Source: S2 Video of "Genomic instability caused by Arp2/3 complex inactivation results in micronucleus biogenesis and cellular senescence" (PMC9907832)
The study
The authors use cultured mouse tail fibroblasts (p16Ink4a/Arf-null) carrying a floxed Arpc2 gene and a tamoxifen-inducible Cre. Adding 4-OHT removes ArpC2, a core subunit of the actin-nucleating Arp2/3 complex (iKO cells); adding the solvent DMSO leaves the gene intact (Flox cells). They ask how the Arp2/3 complex affects the genome and the cell cycle.

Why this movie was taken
It is one of two control (Flox, DMSO-treated) examples, for comparison with movies of iKO cells. Cells were transfected with GFP-tagged histone H2B, which labels chromatin; it is shown in greyscale, brighter where there is more signal. No actin, microtubule or membrane marker is shown. Single panel, live fluorescence imaging with a 20x objective, one image every 12 min, filmed within 1-2 days after DMSO was added. The file has 9 frames, 205 by 184 pixels. No clock or scale bar is visible in the first and last frames, and the exact start time is not given.

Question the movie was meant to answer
How do the shape, position and distribution of the labelled chromatin in a control cell change, if at all, over the filmed period?

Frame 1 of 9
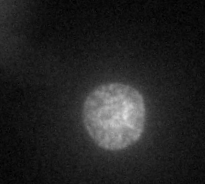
This mouse fibroblast still has the gene for ArpC2, so it should be able to assemble Arp2/3 complex and build branched actin. Its DNA is wrapped around histone octamers, and GFP-H2B built into those nucleosomes reports where chromatin is and how densely it is packed. In a cycling cell, chromatin is duplicated in S phase, condensed at mitotic entry, aligned by spindle microtubules, split between the daughters and decondensed inside new nuclear envelopes. Chromosomes or fragments left out of this process can form micronuclei. Loss of p16Ink4a and Arf weakens the brakes that would normally arrest a stressed cell, so errors can be followed through the cycle. This control shows how chromatin behaves with Arp2/3 intact, the baseline for the knockout.

The cell now holds its chromatin in one smooth-edged, rounded nucleus, which suggests an intact envelope, although no envelope marker is present. H2B fills the nucleus as a mottled meshwork with denser patches and short strands off-centre, and no separate chromosomes or metaphase plate are visible. This fits interphase. The strands could instead be the first condensation of late G2 or early prophase, or folds in the nucleus; one frame cannot decide. I see no chromatin body outside the nucleus, so no evident micronucleus.

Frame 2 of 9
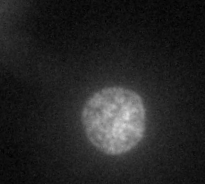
Over these 12 minutes the cell keeps its chromatin inside one rounded nucleus of about the same size, so it has not broken down its envelope or begun to align chromosomes. Inside, the H2B signal looks somewhat clumpier: the fine meshwork now reads as coarser dense patches separated by paler gaps, and the sharp strand seen earlier has softened into a broader dense region on the same side.

This could be early condensation. In prophase, condensin II, active in the nucleus before envelope breakdown, and mitotic kinases begin compacting chromatin into thicker threads while the nucleus stays closed. A small rotation or tilt of the nucleus, or a slight focus change, would also rearrange the pattern, so late G2 or ordinary interphase remains possible. The strand's loss of definition gives little support to a stable nuclear fold. The nucleus has shifted only slightly, and I still see no chromatin outside it.

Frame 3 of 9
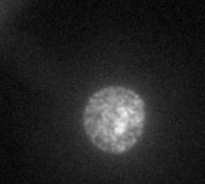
The cell is probably compacting its chromatin further inside a nucleus that is still closed, which favours prophase over ordinary interphase. H2B contrast has risen for a second interval in the same direction. The dense off-centre region has tightened into a brighter, elongated cluster, and short clumps with darker gaps now reach the rim, making the once smooth edge slightly knobbly. In other cells, condensing prophase chromosomes often lie against the inner nuclear envelope, where lamina contacts persist until kinases disassemble it; that could explain the beaded rim.

The nucleus has narrowed only slightly and its chromatin has not spilled out or gathered into a plate, so envelope breakdown has probably not happened. The bright cluster could be grouped pericentromeric heterochromatin, prominent in mouse cells, or overlapping chromatin where the nucleus is thicker or folded. Refocusing could sharpen the texture too, so individual chromosomes would be the firmer test. I see no chromatin fragment outside the nucleus.

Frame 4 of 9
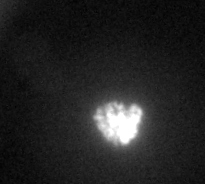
The cell has entered mitosis: its chromosomes are now strongly condensed and have most likely been released from the nucleus, placing it in prometaphase. Within 12 minutes the round H2B outline has become a lobed, notched mass about half the former area, with short finger-like projections that are probably chromosome arms. This supports the prophase reading of the earlier coarsening, because refocusing alone would not reshape and shrink the chromatin this way.

Mitotic kinases, chiefly Cdk1, disassemble lamina and pores, giving condensin I and spindle microtubules access to the chromosomes. What drew them together is not reported here. In human U2OS cells, the first gathering after envelope breakdown is largely independent of microtubules and depends on actomyosin contracting on envelope remnants (PMC6634967); microtubule capture may add to it. Packing the same H2B into less space raises its signal, though cell rounding may add depth, and the saturated core hides individual chromosomes. Dying cells also shrink their chromatin, but usually into smooth balls. No plate has clearly formed, and I see no chromosome detached from the mass.

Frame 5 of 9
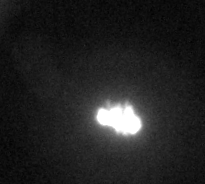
The cell is gathering its chromosomes toward the spindle equator, putting it in late prometaphase or early metaphase. In 12 minutes the notched H2B mass has shortened along one direction while staying about as long in the other, leaving a thick, uneven bar that probably is a forming metaphase plate seen roughly edge-on. In other cells, kinetochores bind microtubules from opposite poles, and kinesins such as CENP-E, with chromokinesins pushing on the arms, bring chromosomes to the middle; the spindle axis here would then run across the bar.

Short, fainter projections on one face are probably chromosome arms, or chromosomes not yet fully aligned. While any kinetochore lacks attachment, the spindle checkpoint should restrain APC/C and keep sister chromatids joined by cohesin. A tilting mass could also look narrower, and saturation hides gaps inside it. I see no second chromatin mass, so no anaphase yet, and no clearly detached chromosome.

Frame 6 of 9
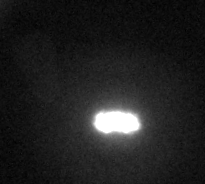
The cell has completed most or all of its chromosome alignment and now holds a compact metaphase plate, which confirms the earlier reading of a forming plate. The H2B bar has kept its length but become thinner and more even. The projections on one face have been drawn in, so the last unaligned chromosomes or loose arms have probably joined the equator. The bar has also turned slightly, which may reflect the spindle rotating as dynein at the cortex pulls on astral microtubules, though sorting out the uneven ends could give the same impression.

Sister kinetochores are probably now pulled toward opposite poles while cohesin resists, and this tension stabilises correct attachments. As the last kinetochores attach, the checkpoint signal should fade and free APC/C-Cdc20 to trigger securin and cyclin B destruction. The shallow dent in one face may be uneven arm packing. Saturation could hide a very early sister split, but I see no separated masses and no chromosome left off the plate.

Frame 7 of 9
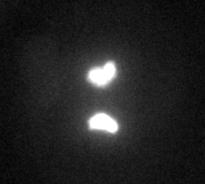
The cell has separated its sister chromatids and carried them apart, putting it in late anaphase or early telophase. Where one H2B plate stood 12 minutes ago, two compact masses of roughly similar size now lie about one former plate length apart, along the axis across the plate, as predicted. The checkpoint was therefore probably satisfied soon after the last frame: APC/C-Cdc20 destroyed securin, freeing separase to cut cohesin.

Shortening kinetochore microtubules probably drew the chromatids poleward, while the sliding midzone pushed the poles apart. Both masses are concave on their outer faces, as expected when chromosomes curve around a spindle pole. One mass has a lobe pointing poleward, so it is unlikely to be a trailing arm; tilt or uneven packing could explain it. The pair is centred away from the old plate, perhaps through spindle or cell movement, or stage drift. I see no bridge or lagging chromosome between them, though a thin, dim one could be missed. Cytokinesis cannot be judged without a membrane marker.

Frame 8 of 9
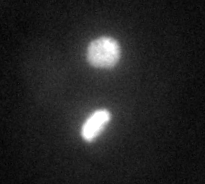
The daughter chromatin sets have moved about half as far apart again, which fits telophase, with the two daughters probably settling into separate cell bodies. Most of the movement belongs to one set, while the other mainly turned. Spindle elongation could look this lopsided if the whole cell or the stage also shifted, as the pair's displacement from the old plate already suggested. Cytokinesis and re-spreading daughters crawling apart could also contribute, but H2B shows neither furrow nor membrane.

The sets now look unlike each other: one is a round, mottled, dimmer disc, the other a saturated rod. Both may be flattened plates, one tipped face-on so light crosses less chromatin, the other edge-on. The disc may also be decondensing, as phosphatases reverse Cdk1 phosphorylation and a new envelope forms and imports protein. Sisters usually exit mitosis nearly together, so tilt probably accounts for much of the difference. The poleward lobe is gone, though a dense patch remains on that side, suggesting it was absorbed or tilted. I see no bridge, lagging chromosome or micronucleus.

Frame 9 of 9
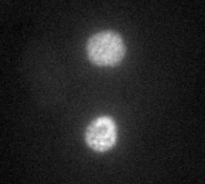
The cell has produced two daughter nuclei that are now decondensing, placing them in late telophase or early G1. The saturated rod has become a rounded, mottled nucleus within 12 minutes. Tipping face-on probably contributed, which supports the earlier tilt reading, but the other daughter kept its round outline while growing wider, dimmer and more even, which favours real decompaction. PP1 and PP2A are probably reversing Cdk1 phosphorylation while import through new pores swells the nuclei.

The coarser daughter has dense chromatin curving around a paler centre. In other cells, telophase chromosomes often form a ring around the spindle axis; a reforming nucleolus could also exclude H2B. It may lag its sister slightly, or lie at a different tilt or focus. The nuclei moved modestly farther apart, consistent with separating daughters, though cytokinesis remains unseen.

Envelope breakdown to anaphase took roughly 24-48 minutes. This control cell divided its chromatin into two similar nuclei without a visible bridge or micronucleus, though tiny fragments could be missed.

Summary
This control fibroblast, which should still be able to build Arp2/3 complex, took its chromatin through one mitosis in 96 minutes. From 0 to 24 min, H2B coarsened within a closed, rounded nucleus and dense clumps reached its rim, as expected if condensins and mitotic kinases were compacting chromosomes in prophase. By 36 min the nuclear outline had gone and a lobed chromosome mass of about half the area remained, so the envelope probably broke down between 24 and 36 min. In human U2OS cells, that first gathering depends largely on actomyosin around envelope remnants (PMC6634967); here its cause is unlabelled. Spindle microtubules then presumably brought the chromosomes to the equator: a rough bar with protruding arms at 48 min became a compact metaphase plate at 60 min. Between 60 and 72 min the sister chromatids separated, implying that the checkpoint was satisfied and separase cut cohesin. The sets were farther apart at 84 min, and by 96 min both daughters had rounded, dimmer nuclei, consistent with decondensation inside new envelopes. Spindle, envelope and cytokinesis were unlabelled and are inferred.

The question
The movie answers clearly for this one cell. Its chromatin changed from one rounded nucleus (frames 1–3) to condensed chromosomes (frame 4), an aligning bar (frame 5) and a compact plate (frame 6). It then split into two sets of roughly similar size (frame 7), which moved apart and became two rounded nuclei (frames 8–9). At 96 min, when neither nucleus was saturated, the two held equal total H2B signal to within about 2%, which fits an even split. I saw no bridge, lagging chromosome or micronucleus, so segregation looks orderly. Confidence in that absence is only partial: the 12-minute interval can miss brief errors, and saturation, the 20x objective and focus can hide small fragments. The other control cell followed the same sequence, but two controls cannot give an error rate or show what Arp2/3 contributes.

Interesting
1. The daughters differ at 96 min: one nucleus is about 15% larger in area and more even, the other smaller with dense chromatin around a paler centre. Their equal total H2B argues against unequal chromatin as the reason. One may be decondensing or importing protein sooner. The difference is clear but the cause uncertain, since tilt or focus could explain it. Z-stacks with lamin and import reporters would test this.

2. One chromatid set carried a poleward lobe at 72 min that was later gone. It could be chromosomes drawn ahead of the rest, or a tilted curved plate, which I find at least as likely. Faster 3D imaging with kinetochore and spindle-pole markers would decide.

3. The daughters separated unevenly and in turn: one set made most of the movement from 72 to 84 min, and the other from 84 to 96 min. The cortex may have pulled unequally, or the daughters may have re-spread at different times. A shift of the whole cell or stage could also produce it, and the other control shows a similar early imbalance, so my confidence in a biological cause is low. Tracking membrane, cortical actin and fixed fiducials in Flox and iKO cells would test whether branched actin matters.

